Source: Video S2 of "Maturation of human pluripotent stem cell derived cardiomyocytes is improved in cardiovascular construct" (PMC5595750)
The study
The authors seed cardiomyocytes derived from human pluripotent stem cells (H7 embryonic or UTA.04602.WT induced line; which one is not stated here) on a vascular-like network pre-formed over 6 days by human foreskin fibroblasts and human umbilical vein endothelial cells. They compare this "cardiovascular construct" with cardiomyocytes cultured alone, in structure, gene expression, electrical activity and calcium.

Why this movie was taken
It is an example of contractility in the construct, to be compared with a movie of cardiomyocytes alone. Transmitted-light view, single panel, no fluorescent marker, so cell types are not distinguished by colour. No drug is mentioned. Listed magnification 20x (if S2). Culture day, frame interval and scale are not given; no clock or scale bar is printed.

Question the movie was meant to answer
Is there contraction in this culture, and if so, how is it distributed across the field and over time?

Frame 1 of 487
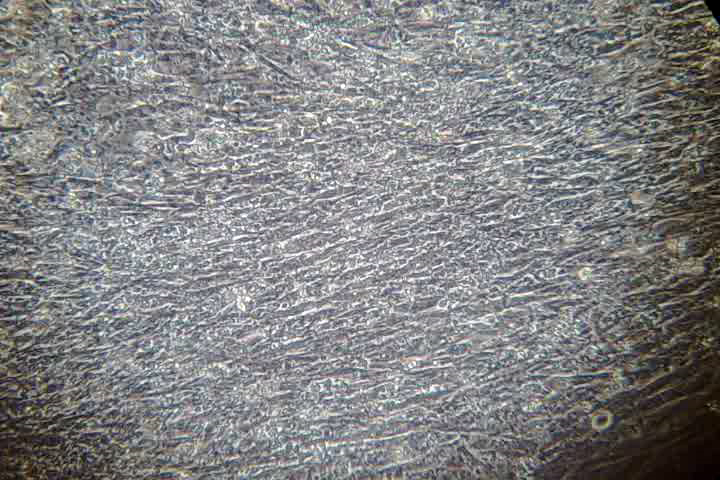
The culture is a confluent, tissue-like layer in which human cardiomyocytes should sit on a bed of fibroblasts and endothelial cells that had six days to build a vessel-like network. Elongated, phase-bright cells lie tightly packed and nearly parallel over most of the layer, while one corner holds a more disordered, patchy region. That shared grain is typical of crowded fibroblasts and their matrix, which probably guide the cells seeded on top, but without markers I cannot separate cardiomyocytes from stroma or pick out endothelial tubes. The few rounded, refractile bodies are probably loosely attached or dying cells.

In stem-cell-derived cardiomyocytes generally, spontaneous depolarisation opens L-type calcium channels, calcium release from internal stores adds to the rise, and calcium-bound troponin lets myosin pull on actin. Gap junctions carry the impulse between neighbours; fibroblasts and matrix carry the force further, so a non-muscle cell can be tugged passively.

The movie asks whether this layer beats, and whether as one coupled sheet or as separate foci. A single frame cannot show whether the cells are relaxed or shortened. For now, the layer is continuous and aligned, a structure that could transmit force along its grain, with contraction still untested.

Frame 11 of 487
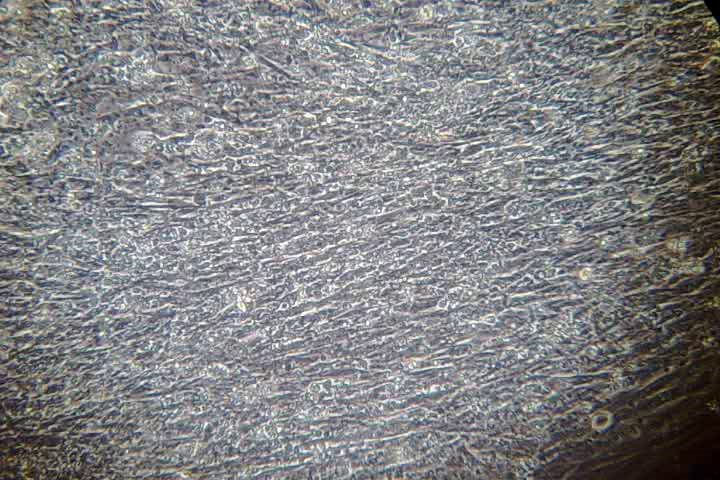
The layer is already moving as the movie opens, and the motion fits the end of a contraction. For about five frames the cells hold one position, then the rows below the disordered patch and across the middle of the layer slide back, mostly away from the patch. They cover half of that return by about frame 9 and two-thirds by frame 11, and the slide is slowing. Travel is only a fraction of the gap between neighbouring rows. Neighbouring regions move by different amounts, and the ring-shaped body near the dim edge hardly takes part, so this is deformation of the tissue rather than a camera shift.

In cardiomyocytes generally, calcium is pumped back into the stores and out of the cell, troponin lets go of it, and myosin detaches. The stretched stroma and matrix would then pull the rows back, which suits a slide that starts fast and fades. The shortening that set it up would lie before the first frame, so the reading as relaxation still needs a full beat to confirm it.

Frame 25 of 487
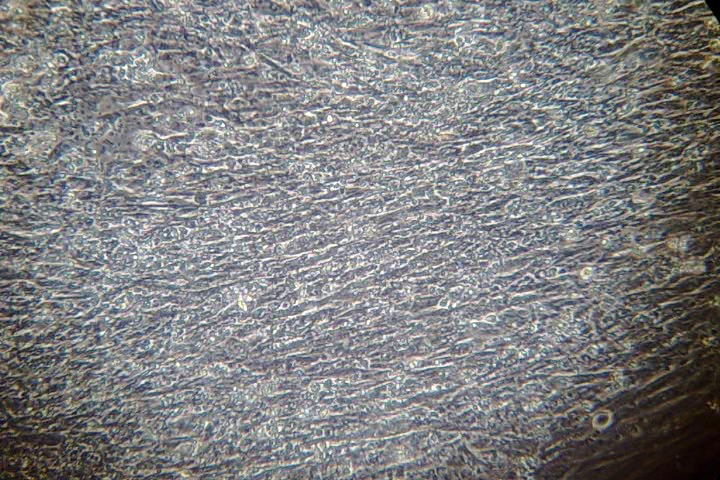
The layer finishes relaxing and comes to rest. The rows below the disordered patch and in the middle of the layer creep the last third of the way back, slower and slower, and are nearly still by about frame 18. From there to frame 25 the cells keep their spacing, while the whole picture slides slightly as one piece, which is the stage or camera and not a pull.

A slow tail after a faster return is what a sheet would show if myosin had mostly let go and the remaining movement came from elastic stroma settling. Fibroblasts and matrix probably set this tail as much as calcium removal does. In the cardiomyocytes cytosolic calcium should now be low, with pacemaking currents carrying the membrane slowly back toward threshold; nothing in this view reports that directly. The abrupt sharpening of fine texture across the layer late in the interval is the video refreshing its detail.

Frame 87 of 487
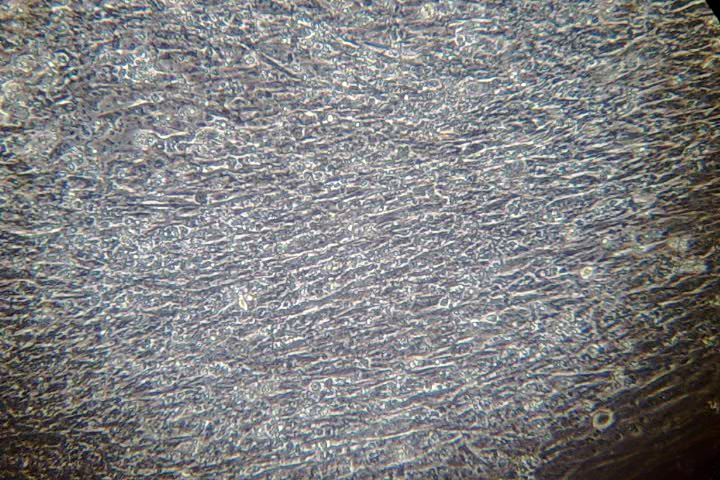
The layer contracts and relaxes once, clearly and as a whole. After resting to about frame 50, cells start to move almost together at frame 51, reach nine-tenths of their travel by about 57, peak near 63, are half-way back by 73 and settle by about 90% near the end of the interval. Rows below the disordered patch are pulled across their grain toward the patch, rows in the middle move obliquely the same way, and rows beyond it on the far side are drawn in along the layer. The band bordering the patch is compressed while rows farther out are stretched, so the force is local shortening passed on to neighbours.

The speed suits a calcium-triggered twitch: a quick rise as myosin engages, then a slower release as calcium is removed and the stroma recoils. Fine outlines soften during the fast phases because the video loses detail when cells move. The ring-shaped and far-side rounded bodies sit where the sheet barely travels, so they stay put, while the refractile body among the rows shifts a little and returns. At ordinary video rates the half-height duration, about 20 frames, is roughly 0.7-0.8 seconds.

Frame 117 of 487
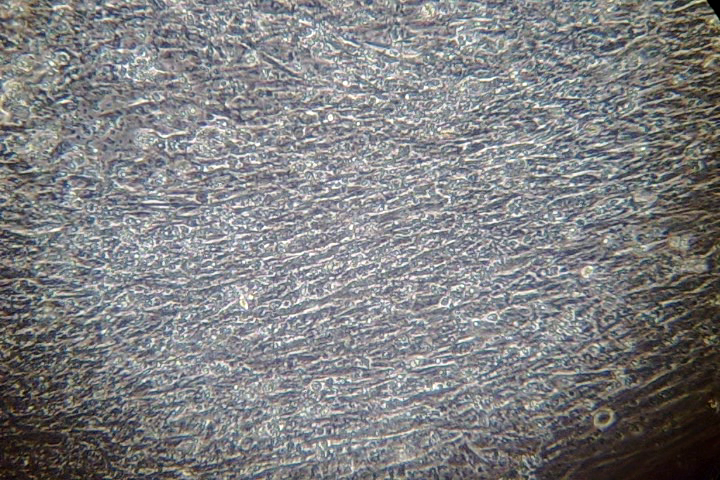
The layer rests between beats. The last small remainder of the previous contraction fades over the first ten or so frames, and from then to frame 117 the rows below the disordered patch, the middle rows and the rounded bodies keep their spacing. The outline changes at the very end come with a slight shift of the whole picture in one direction, the same in quiet and mobile regions, so they are camera or stage movement and video redraw rather than the start of a twitch.

This pause is when heart-muscle cells reset. Calcium should be low, myosin mostly detached, and the cells least able to pull, while in stem-cell-derived cardiomyocytes generally inward pacemaking currents slowly bring some cells toward threshold. The completeness of the rest matters: the sheet returns to nearly the same shape after pulling, so the bed behaves elastically on this time scale and stores no visible permanent strain from one beat.

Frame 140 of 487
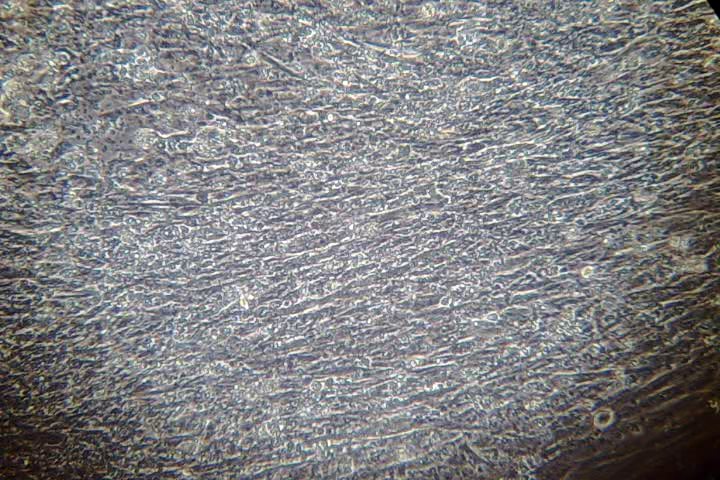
The layer stays at rest. From frame 117 to 140 the rows below the disordered patch and across the middle hold their spacing and direction, and the refractile, ring-shaped and rounded bodies keep the same neighbours. The slightly changing look of rounded profiles in the patch is not accompanied by any local displacement.

The quiet period since the last contraction now lasts about 50 frames, some two seconds at ordinary video rates, and much longer than the contraction itself. A long rest after a short pull is typical of slow spontaneous beating in human stem-cell-derived cardiomyocytes: single cells measured by video beat from about 12 to 66 times a minute, with rest the longest phase in slow ones (PMC3984432). What ends the pause is probably a pacemaking cell reaching threshold and passing its impulse through gap junctions, but neither voltage nor calcium is reported here.

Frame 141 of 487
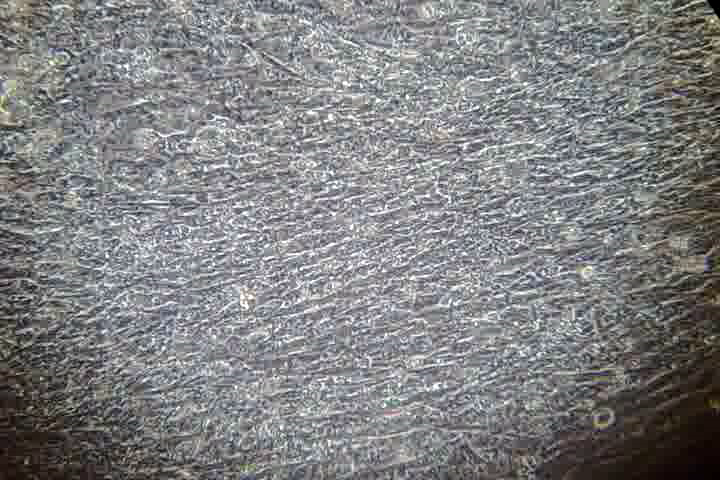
The layer is still at rest in this single-frame step. The rows below the disordered patch and the middle rows keep their positions, as do the ring-shaped, refractile and far-side rounded bodies. Cell outlines break up into square blocks everywhere at once, which is video encoding, so the lost edges say nothing about shortening or calcium.

One frame is a small part of a twitch: the contraction seen earlier took several frames to develop and moved neighbouring regions by different amounts, neither of which happens here. The cardiomyocytes therefore remain between beats, probably with calcium low and the membrane drifting toward threshold.

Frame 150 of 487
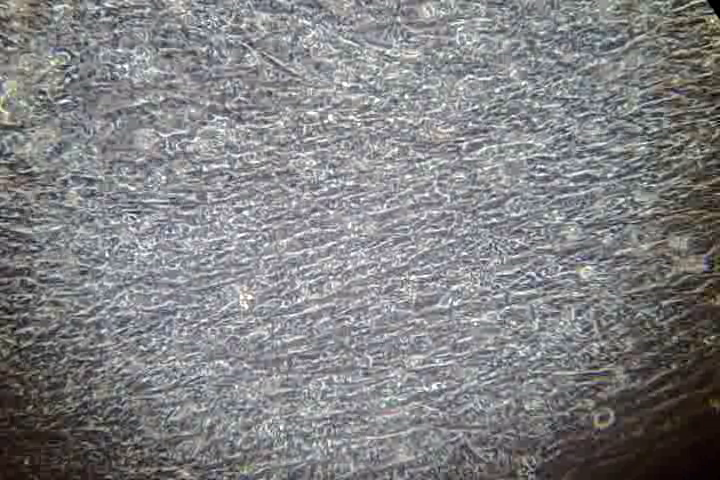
The layer begins its next contraction. Cells are still until about frame 145, then rows across the whole layer move almost together: a small pull at 146, half of the full excursion by about 148-149 and three-quarters by 150. The pattern is the same as in the earlier beat, with rows below the disordered patch and in the middle drawn toward the patch and the ring-shaped body nearly fixed. The softened outlines come partly from poor video detail, but the displacement is regional and grows steadily, which encoding would not produce.

The abrupt, shared start suggests that an impulse spread through coupled cardiomyocytes faster than the frames can follow, with calcium entry and store release then letting myosin engage. Some cells, especially fibroblasts, may simply be tugged through the matrix. The rest from the previous beat's onset to this one was about 95 frames, a little over three seconds at ordinary video rates.

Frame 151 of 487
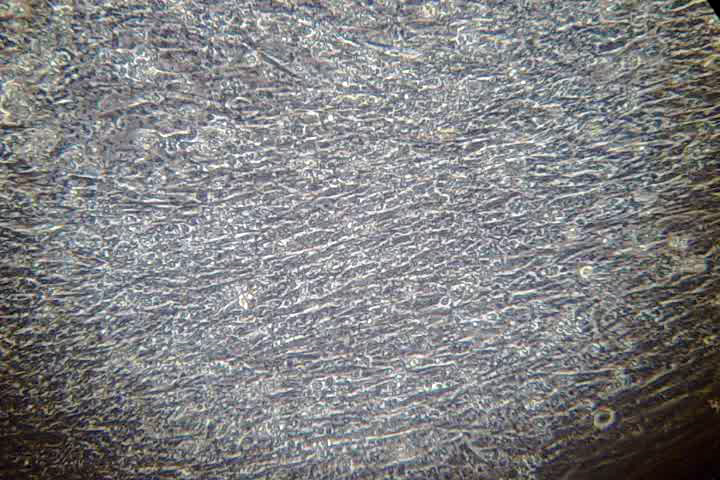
The layer goes on shortening through this single-frame step, from about three-quarters to over four-fifths of its full excursion. The rows continue the movement toward the disordered patch that began a few frames earlier, each by only a small amount. Cell edges also sharpen everywhere at once as the video refreshes, and that is the more conspicuous change, but it is separate from the pull.

The clear image shows the tissue while pulled: the rows remain continuous and nearly parallel, with no gaps opening between them. Cells therefore hold together under load, as expected if cell junctions and fibroblast matrix tie muscle and stroma into one sheet. The movement is already slowing, which fits active force coming into balance with the resistance of the stretched bed.

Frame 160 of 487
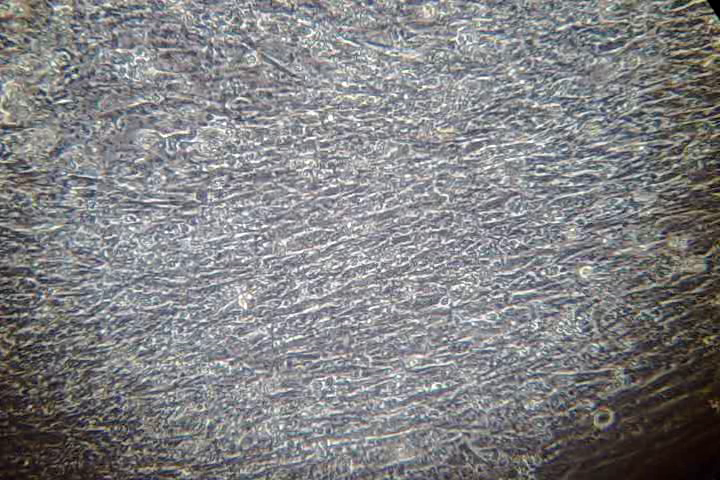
The layer reaches full contraction and holds it. The rows complete their movement toward the disordered patch by about frame 153, stay near the maximum through 158-160 and show no sustained return by the end of the interval. The extent and pattern match the earlier beat: strongest below the patch and across the middle, extending to the far side beyond it, and almost nothing at the ring-shaped and far-side rounded bodies. The refractile body moves about a third as far as the most mobile rows.

Holding a plateau for several frames means pull and resistance are balanced, with enough calcium still bound to troponin to keep myosin cycling. In single induced-pluripotent-cell cardiomyocytes the fully contracted phase was at most about 30 milliseconds (PMC3984432); a sheet could hold longer because its cells peak at slightly different times and share a stiff bed, although the two measurements are not defined identically.

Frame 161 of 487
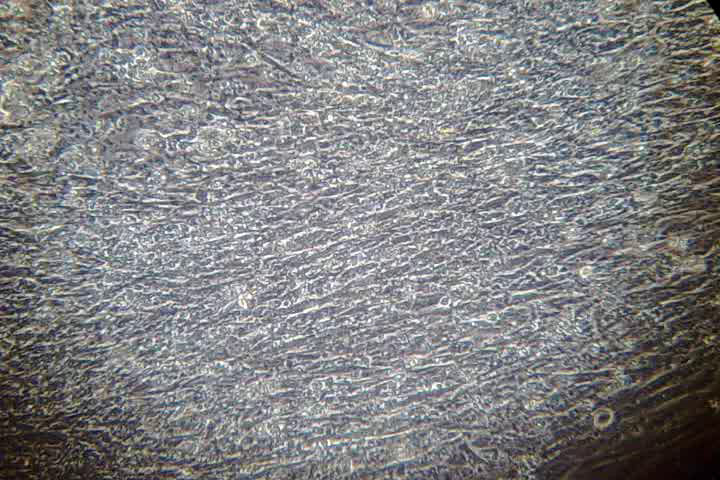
The contracted layer may be just starting to let go in this single-frame step: the rows slip back by roughly a tenth of the excursion, which is near the smallest change one frame can show. They are still drawn toward the disordered patch, and nothing moves at the ring-shaped body. Cell edges are redrawn across the layer at the same moment, as at frames 141 and 151; that ten-frame refresh belongs to the video and is far faster than the interval between contractions, so it should not be read as a beat.

If relaxation has begun, calcium is falling as pumps return it to the stores and exchangers carry it out of the cell, and fewer myosin heads are pulling against the stretched stroma.

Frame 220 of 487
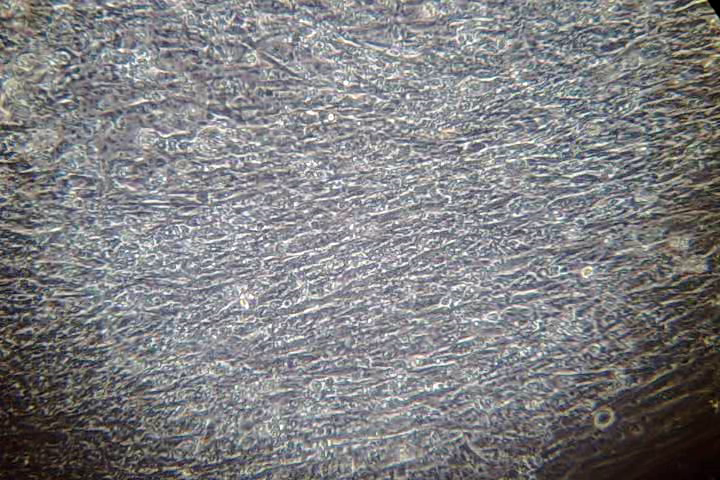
The layer relaxes from its contraction and then rests. The rows slide back away from the disordered patch, half-way by about frame 167 and nine-tenths by 178, with a slow remainder gone by about 209. This return takes roughly twice as long as the rise, the usual asymmetry of a cardiac twitch, in which calcium removal and elastic recoil are slower than the onset of pull. The cells regain almost exactly the positions they held before the beat, so the bed recoils and is not left deformed.

Around frames 194-207 the whole picture slides one way and partly back, equally in quiet and mobile regions, which is camera or stage movement. Softer edges and brighter profiles at 220 come without local displacement, so they are not a beat. The layer has been quiet for about 40 frames, with the cardiomyocytes probably depolarising slowly toward the next one.

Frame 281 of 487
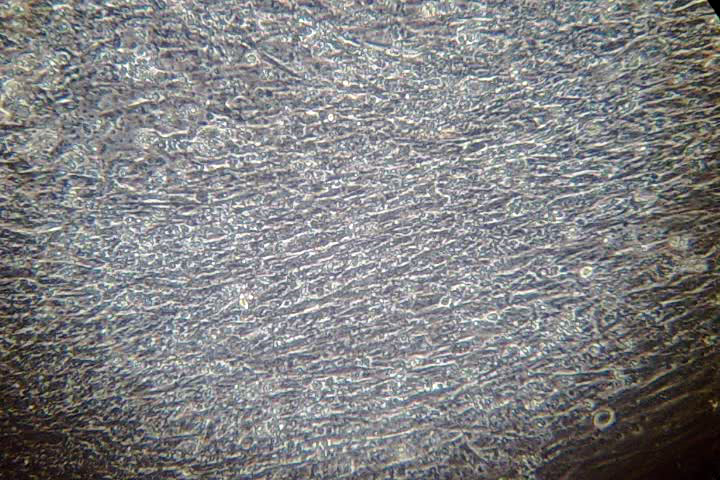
The layer rests until about frame 256, then contracts as one sheet. The pull reaches half its travel at 259, nine-tenths at 264 and its maximum near 269; by 278 the rows are more than half-way back, and about a quarter of the excursion remains at 281. Rows below the disordered patch move across their grain toward it, the middle rows follow obliquely and the far-side rows are drawn inward, the same map and the same strength as in the two full beats before.

Such repeatability points to the same cells pulling each time, recruited through a stable electrical pathway, with stroma anchoring the edges in the same way. Regions start within about two frames of one another with no consistent order, so any travelling wave is too fast to resolve here. The interval since the previous onset is about 111 frames, against 95 before, about four seconds at ordinary video rates, which fits slow spontaneous beating.

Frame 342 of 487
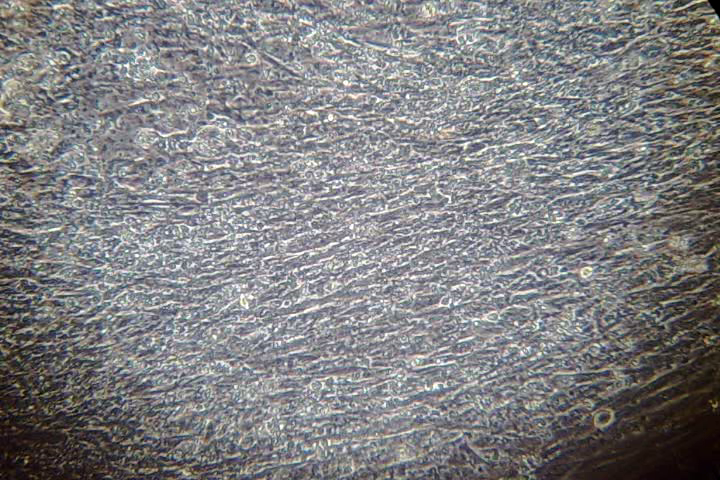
The layer completes its relaxation and rests. The last quarter of the excursion disappears over about ten frames, and from roughly frame 291 onward the rows, the refractile body and the rounded bodies hold their positions through 342. Small shifts late in the interval are the same everywhere in the picture and so belong to the camera; the softened outlines at 342 come with no local movement.

The long, still pause after a brief pull again shows the cells spending most of each cycle relaxed. A rest this flat also argues against small extra twitches from independent clusters within the field, since those would deform their own neighbourhoods between the main beats. Cardiomyocytes able to pull visibly therefore seem to wait for the shared signal, as expected if gap junctions hold them to one rhythm.

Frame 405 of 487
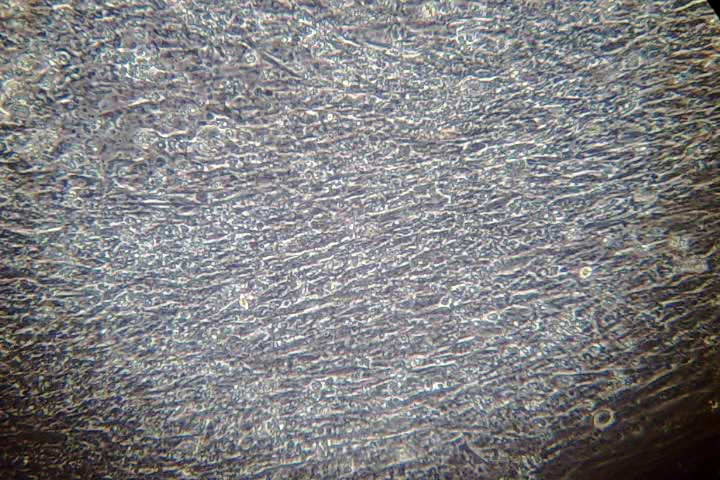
The layer contracts again, on schedule and with the same pattern. It is still until about frame 362, reaches half its travel by 365 and nine-tenths by 370, peaks near 376, is more than half-way back by 384 and is essentially at rest by 397-405. The rows bordering the disordered patch are compressed toward it by a few per cent while rows farther from it stretch, and the ring-shaped body scarcely moves.

The onset comes about 106 frames after the previous one, close to the 111 of the preceding interval, so the sheet is keeping a fairly regular pace. The pull is within a few per cent of earlier beats, suggesting that each calcium release recruits a similar amount of force. Outlines soften only while the cells are moving and sharpen once they stop. The movement is larger across the grain than along it, so the elongated cells seen here need not all be the ones shortening; some are probably stroma carried by contracting neighbours.

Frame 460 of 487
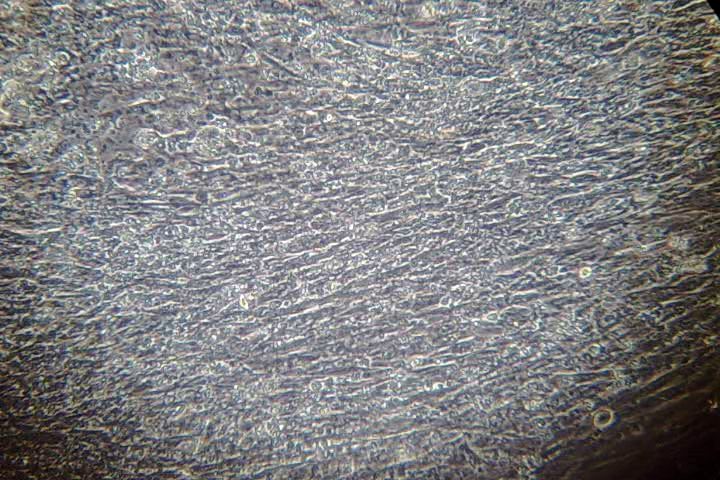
The layer rests throughout. From frame 405 to 460 the rows below the disordered patch, the middle rows and the rounded bodies keep their spacing. Brief changes in sharpness around 414, and a one-frame jolt near 443, come with shifts shared by the whole picture, so they are camera or encoding effects and not twitches.

The pause since the last contraction ended is already about 60 frames, two seconds or more at ordinary video rates. The rests between the earlier beats lasted comparably long, and none was interrupted by a partial or local contraction. That steadiness suggests one dominant pacemaking group setting the rhythm for the visible cardiomyocytes, though where it sits, inside or outside this field, cannot be told from movement alone.

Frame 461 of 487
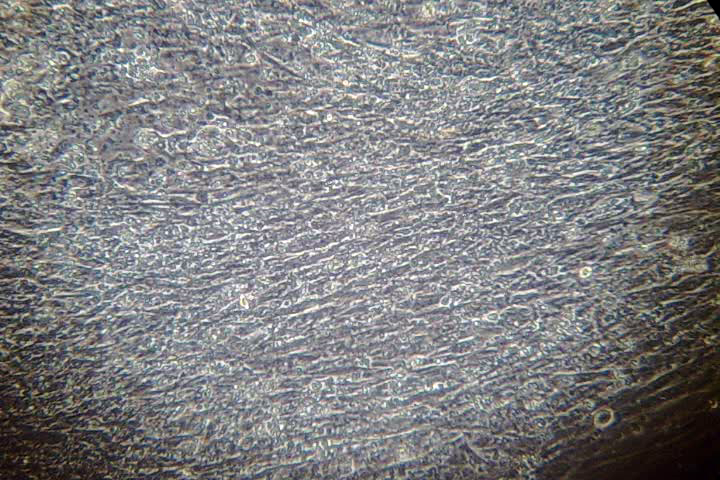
The layer is still at rest in this single-frame step. Fine texture is redrawn and edges become crisper, most obviously in the dense rows below the disordered patch, but no region moves relative to its neighbours and the refractile, ring-shaped and far-side rounded bodies keep their places. This is the video's periodic refresh.

The contractions seen so far displaced neighbouring regions by different amounts and took several frames to build, so a uniform redraw without travel should not be mistaken for one. The cardiomyocytes remain in their pause, now close to a hundred frames after the last onset, and another impulse would be due soon if the pace of about 106-111 frames holds.

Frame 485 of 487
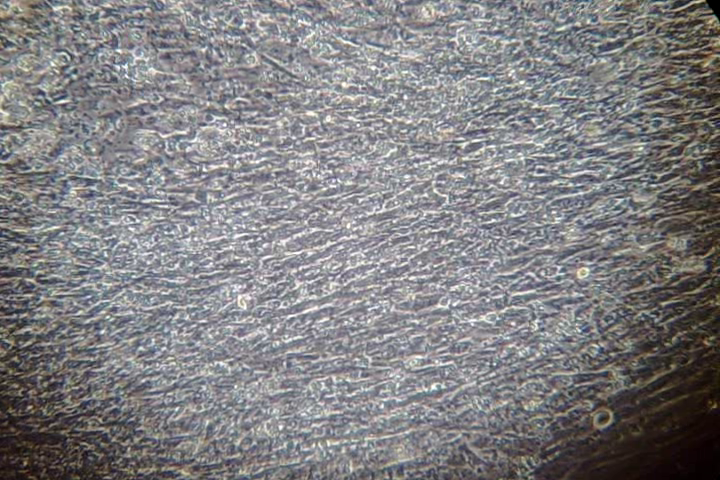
The layer contracts once more, at the expected time. It rests until about frame 470, passes half its travel at 473 and nine-tenths by 478-480, and then holds the contracted position to 485. Rows below the disordered patch, in the middle and on the far side are drawn toward the patch with the same map as before, and the onset is about 108 frames after the last one. The slow one-way shift of the rounded bodies at the very end is shared by the whole picture and is camera or stage movement added to the contraction.

Three successive intervals of 111, 106 and 108 frames make this a steady rhythm of about 14-17 beats a minute at ordinary video rates. That lies within the range reported for single induced-pluripotent-cell cardiomyocytes, toward the slow end (PMC3984432). The near-simultaneous pull across most of the field supports one electrically coupled population acting through a shared bed.

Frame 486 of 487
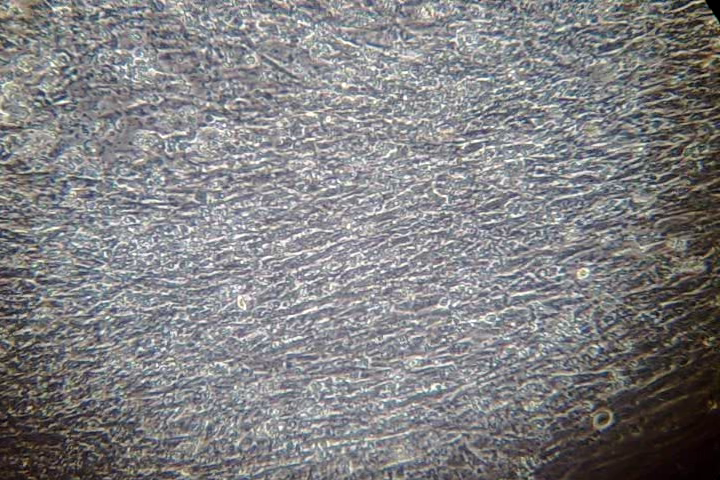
The layer stays contracted in this single-frame step. The rows remain drawn toward the disordered patch, with no return yet that exceeds measurement noise, so the cells are still on the plateau of this beat. The whole picture shifts slightly and sharpens at the same time, equally in quiet and mobile regions, which is camera movement and a video refresh.

Calcium is presumably still high enough to keep myosin attached and balance the pull of the stretched stroma. The earlier beats also held near maximum for roughly ten frames before releasing, so the absence of recoil here is expected and does not suggest a sustained contracture.

